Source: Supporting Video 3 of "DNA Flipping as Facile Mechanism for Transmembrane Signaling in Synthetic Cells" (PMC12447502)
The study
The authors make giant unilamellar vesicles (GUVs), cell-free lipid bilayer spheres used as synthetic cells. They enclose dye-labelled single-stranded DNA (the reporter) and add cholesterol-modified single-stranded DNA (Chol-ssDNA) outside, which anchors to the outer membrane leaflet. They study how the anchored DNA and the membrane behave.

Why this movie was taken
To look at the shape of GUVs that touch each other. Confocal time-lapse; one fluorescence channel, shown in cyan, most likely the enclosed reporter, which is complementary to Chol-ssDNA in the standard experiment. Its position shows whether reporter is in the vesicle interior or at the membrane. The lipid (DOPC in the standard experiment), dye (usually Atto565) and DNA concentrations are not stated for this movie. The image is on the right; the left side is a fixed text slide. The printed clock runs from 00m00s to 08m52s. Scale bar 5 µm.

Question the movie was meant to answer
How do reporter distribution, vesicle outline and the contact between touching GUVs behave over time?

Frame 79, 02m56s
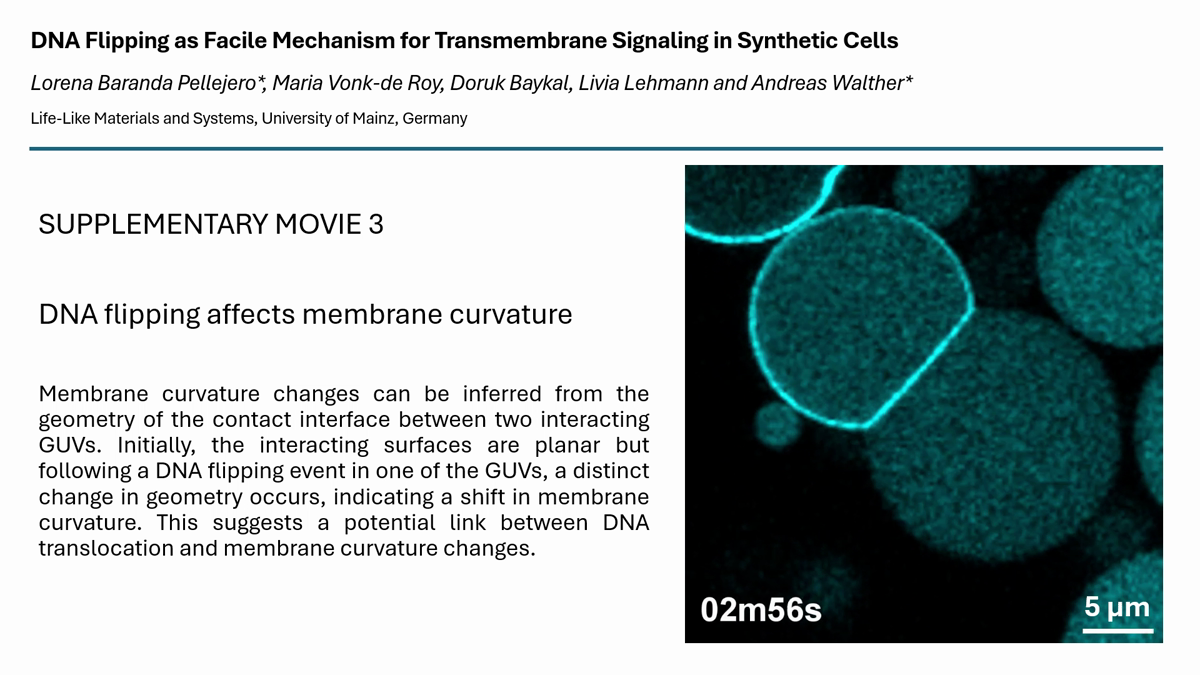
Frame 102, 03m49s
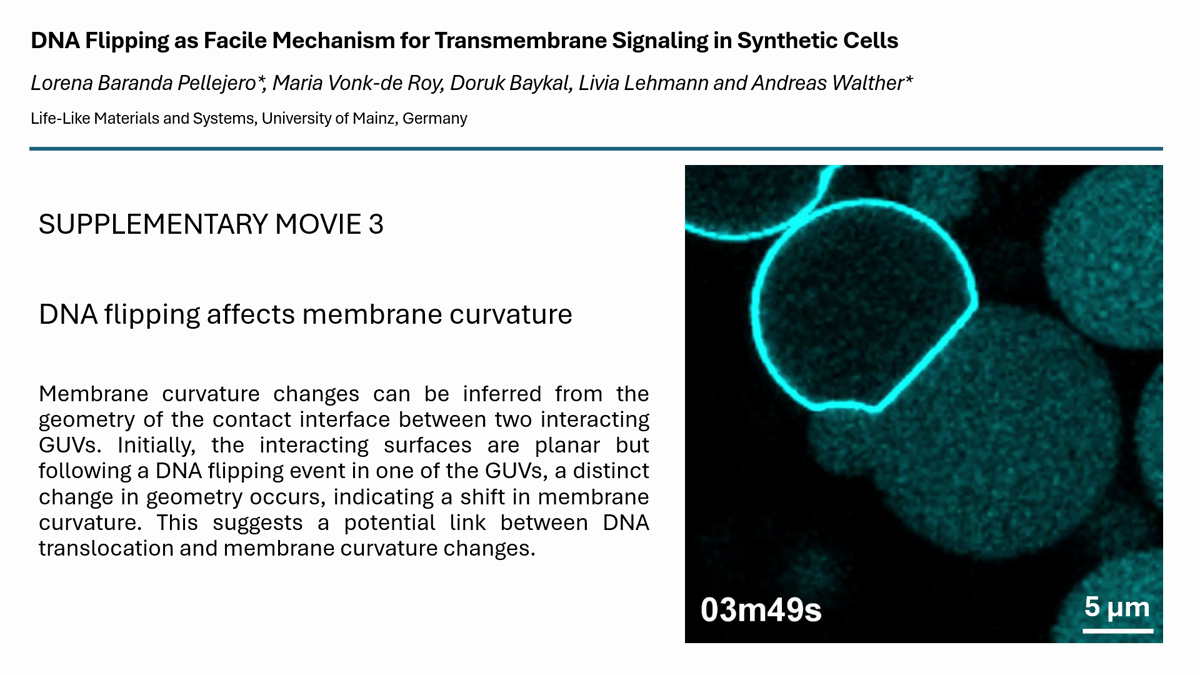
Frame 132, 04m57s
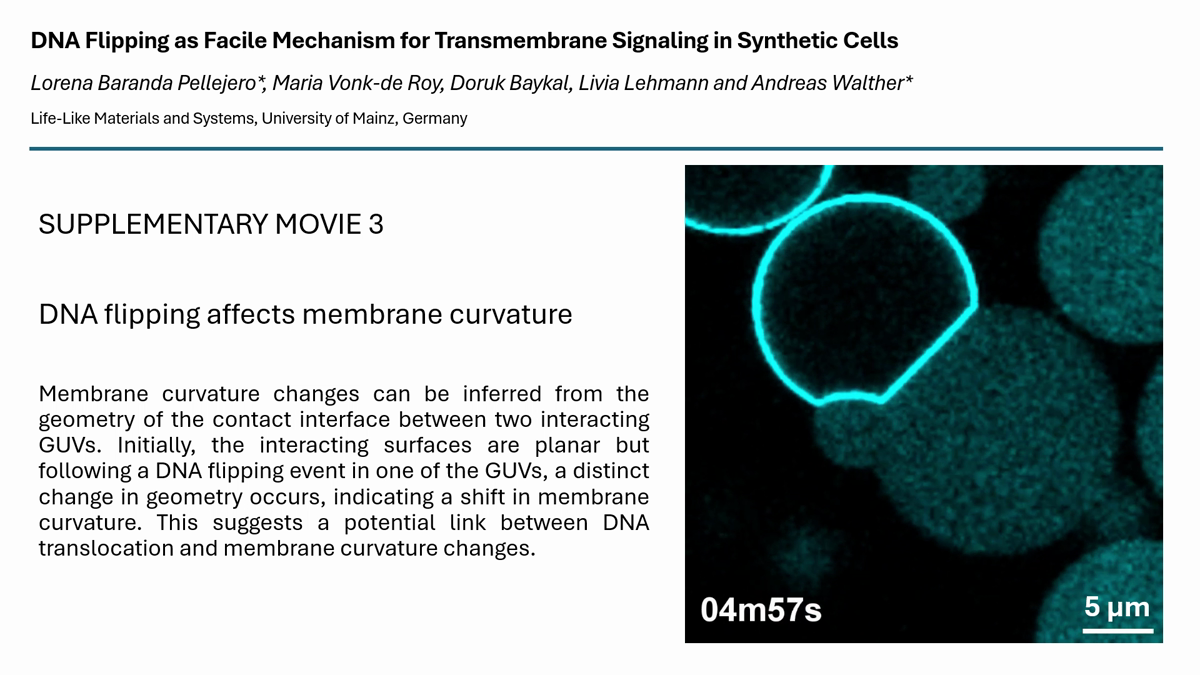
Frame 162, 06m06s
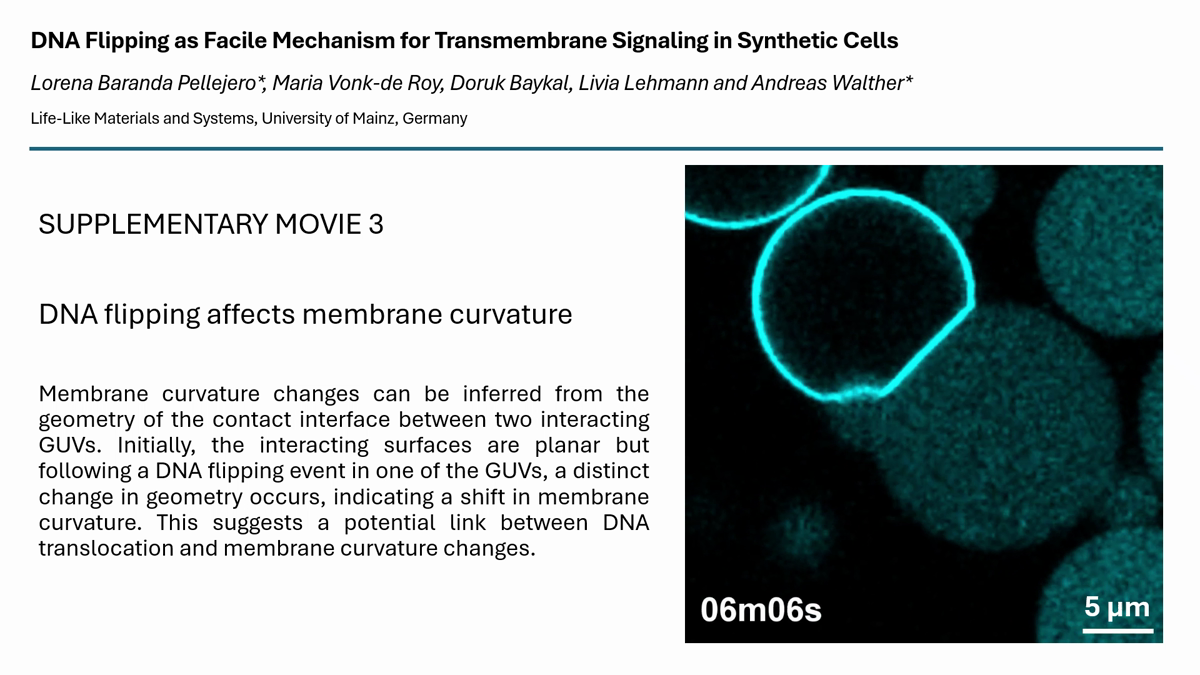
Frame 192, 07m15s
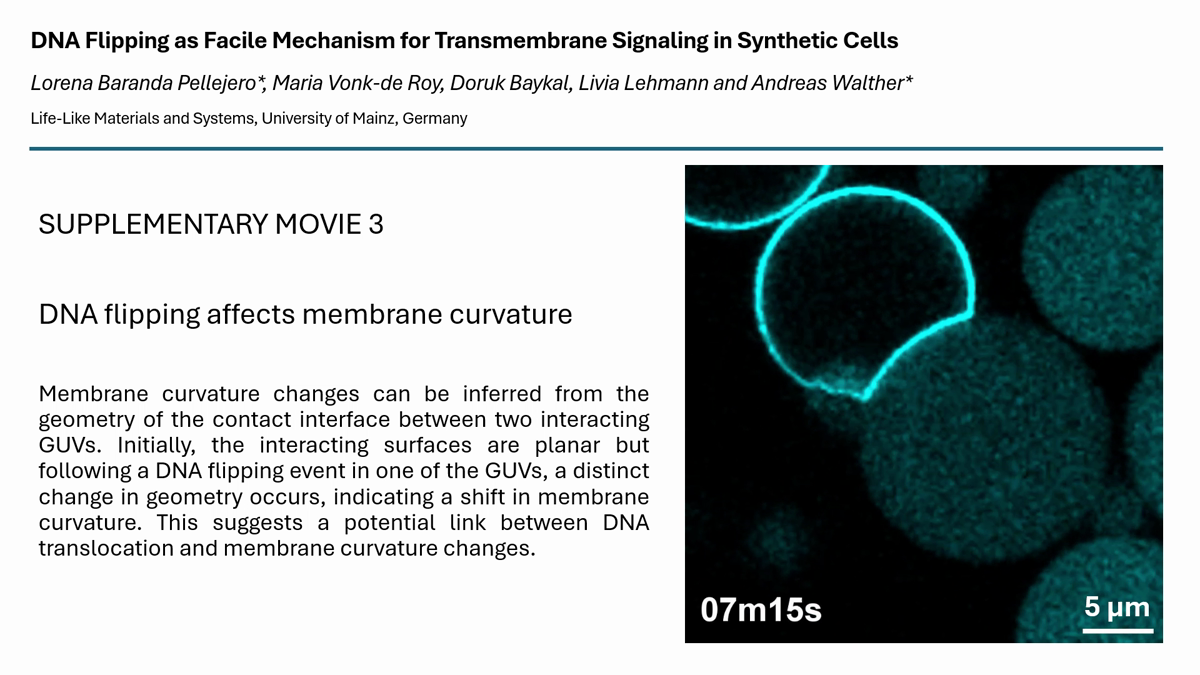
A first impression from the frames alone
The straight contact seems to shorten before the snap, then regain length as it curves. Seen, by eye on reduced sheets: the end-to-end contact looks roughly a fifth shorter at 06m04s than at 02m45s, mainly because the end next to the dent retreats toward the other end. After the snap the end-to-end distance is slightly larger again and the curved path longer still. The notes call the contact unchanged because they track only its curvature. Inference: the small body may act as a wedge that peels the adhesion zone, and the snap may be a re-zippering that regains adhesion area once the wedge weakens. That would make adhesion, rather than DNA-driven curvature, the driver.

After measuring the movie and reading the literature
Vesicle contact shrinks, then partly regrows on snapping
In one pair of touching artificial cells, the straight shared wall shortened by about a fifth while a small vesicle sat in the groove at one end, then regained about a quarter of that loss as it suddenly bowed into the cell whose DNA had moved; the cause is untested, but a loss of tension in that cell fits best.

This is one event in one pair of vesicles, imaged in one plane. No lipid dye, z-stack, second pair or tension measurement exists, so the cause is untested.

The first reader saw the shared wall shorten and then recover as it bent. Full-resolution tracing confirms this. The wall is 11.28±0.12 µm long and steady until a small body moves into the cleft. It falls to 8.84±0.12 µm, then rises to 9.38-9.51 µm at and after the snap. The loss is 22%, and about a quarter of the straight-line loss returns (about a third along the curved path).

Two processes are mixed. I compared each corner with the point where the two fitted vesicle circles cross. The upper corner sits on that point throughout. The dent-end corner is held 1.2-1.3 µm short of it, which fits the third vesicle occupying that end. This offset is complete by about frame 105. The remaining decline is smaller overlap of the circles (11.35 to 10.1 µm). It may be real separation, but a focal offset allowed by the fitted radii could explain most of it, and similar drift occurred before any wedge was present. At the snap only the dent end regains length; overlap does not grow. The small body also blurs out of the plane, which may help that end re-close.

The wall bends between two consecutive frames while neighbours stay still, so it is not a cut. It comes about two minutes after the interior reporter has gone, which argues against DNA redistribution as the immediate trigger without excluding a delayed effect. A force balance at the upper corner gives a flipped-to-unflipped tension ratio of 0.93 before, 0.40 just after and 0.17 later, and matches the measured wall curvature. The two share an input, so this is consistency, not proof. The simplest reading is that the flipped vesicle lost relative tension and its neighbour bulged into it. Against it, the free radius does not drop at the snap, so volume loss is not shown. The ratios cannot exclude adhesion either: relative to the flipped vesicle's own tension, it rises. The reader's wedge is supported as geometry; adhesion as the driver is not.

The source paper says only that the contact goes from planar to another geometry. Patch contraction as membranes tighten, sudden contact-angle jumps and curved patches between unequal vesicles were described for DNA-tethered pairs (PMC4354032). What remains new is a single traced case after DNA flipping with a third vesicle at the rim. None of the four other movies offers a comparable contact. A z-stack with a lipid dye, and osmotic deflation of unflipped pairs with and without a wedge, would decide.

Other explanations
1. Wedge peeling, then adhesion-driven re-zippering (the reader), about 20% as main driver. For: onset coincides with the dent; the regain is confined to the dent end; adhesion relative to the flipped GUV's tension rises. Against: the wedge offset saturates by about f105 while the chord keeps falling; overlap does not regain; before any wedge the two-circle chord already moved between 11.6 and 10.6 µm.

2. Section leaving the widest plane: not sufficient alone, but not excluded for part. If true radii were constant, the fitted radii (big 9.03 to 8.75, small 7.85 to 7.70 µm) allow an offset of 2.2 µm and up to about 1 of the 2.4 µm, i.e. most of the two-circle part. Against: right-hand neighbour radius steady; cannot give a one-frame bend with a one-end regain.

3. DNA redistribution changing spontaneous curvature (the authors), about 15% as direct cause. For: the wall bends into the flipped GUV, after flipping. Against: the interior is dark by about f120, roughly 2 min before the snap, and the free radius hardly changes. A delayed effect is not excluded.

4. The small body leaving the plane, so that the dent disappears from the section; about 30% as a contributor to the regain. For: it fades and blurs from about f150.

5. Tracing or saturation artefact, under 5%: the membrane is saturated, but scatter is 0.1 µm against a change of 2.4 µm.

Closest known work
PMC4354032 (Parolini 2015; passages opened) is the nearest. Same: pairs of DNA-coated GUVs whose adhesion patch contracts and centre distance grows as membranes tighten; sudden jumps in contact angle attributed to drops in reduced volume, some correlated with measured volume drops and with transient pores proposed; very curved patches expected for unequal radii or reduced volumes. Different: temperature-driven, DNA bridges, no third vesicle at the rim, no DNA flipping; no frame-by-frame curvature reversal in the passages read.
Left as new: one traced case after DNA flipping, with a third vesicle at the rim and the loss split between the two ends.

PMC3261509 (abstract only): adhesion strength from contact angle; no dynamics seen. PMC12550850 (abstract only): tension and adhesion from shapes of deflated adhered GUVs. Nikolov 2007, cited by the source: not found in the open set, not read.

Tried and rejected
Failed attempts: first traces cut by the crop; corner windows misplaced; gradient fit of the big GUV jumped to the small body, replaced by a RANSAC half-height fit. Small-GUV radius and two-circle values for f73-90 not used, as the trace jumps to the neighbouring ring. Splice at f169-170 rejected.

Measurements that go against or are left unexplained: the pre-flip two-circle chord drifts 11.6 to 10.6 and back to 11.1 µm with no wedge; apparent radii of both GUVs shrink (focus or volume, not separable); free radius shows no drop at the snap; adhesion relative to the flipped GUV's tension rises; signal above the dent rises from about 44 to 88 across the snap (bright fold or extra membrane, unidentified), and late in the movie membrane signal falls (250 to 223) while interior signal rises (5 to 13), which may be focus, bleaching or release.

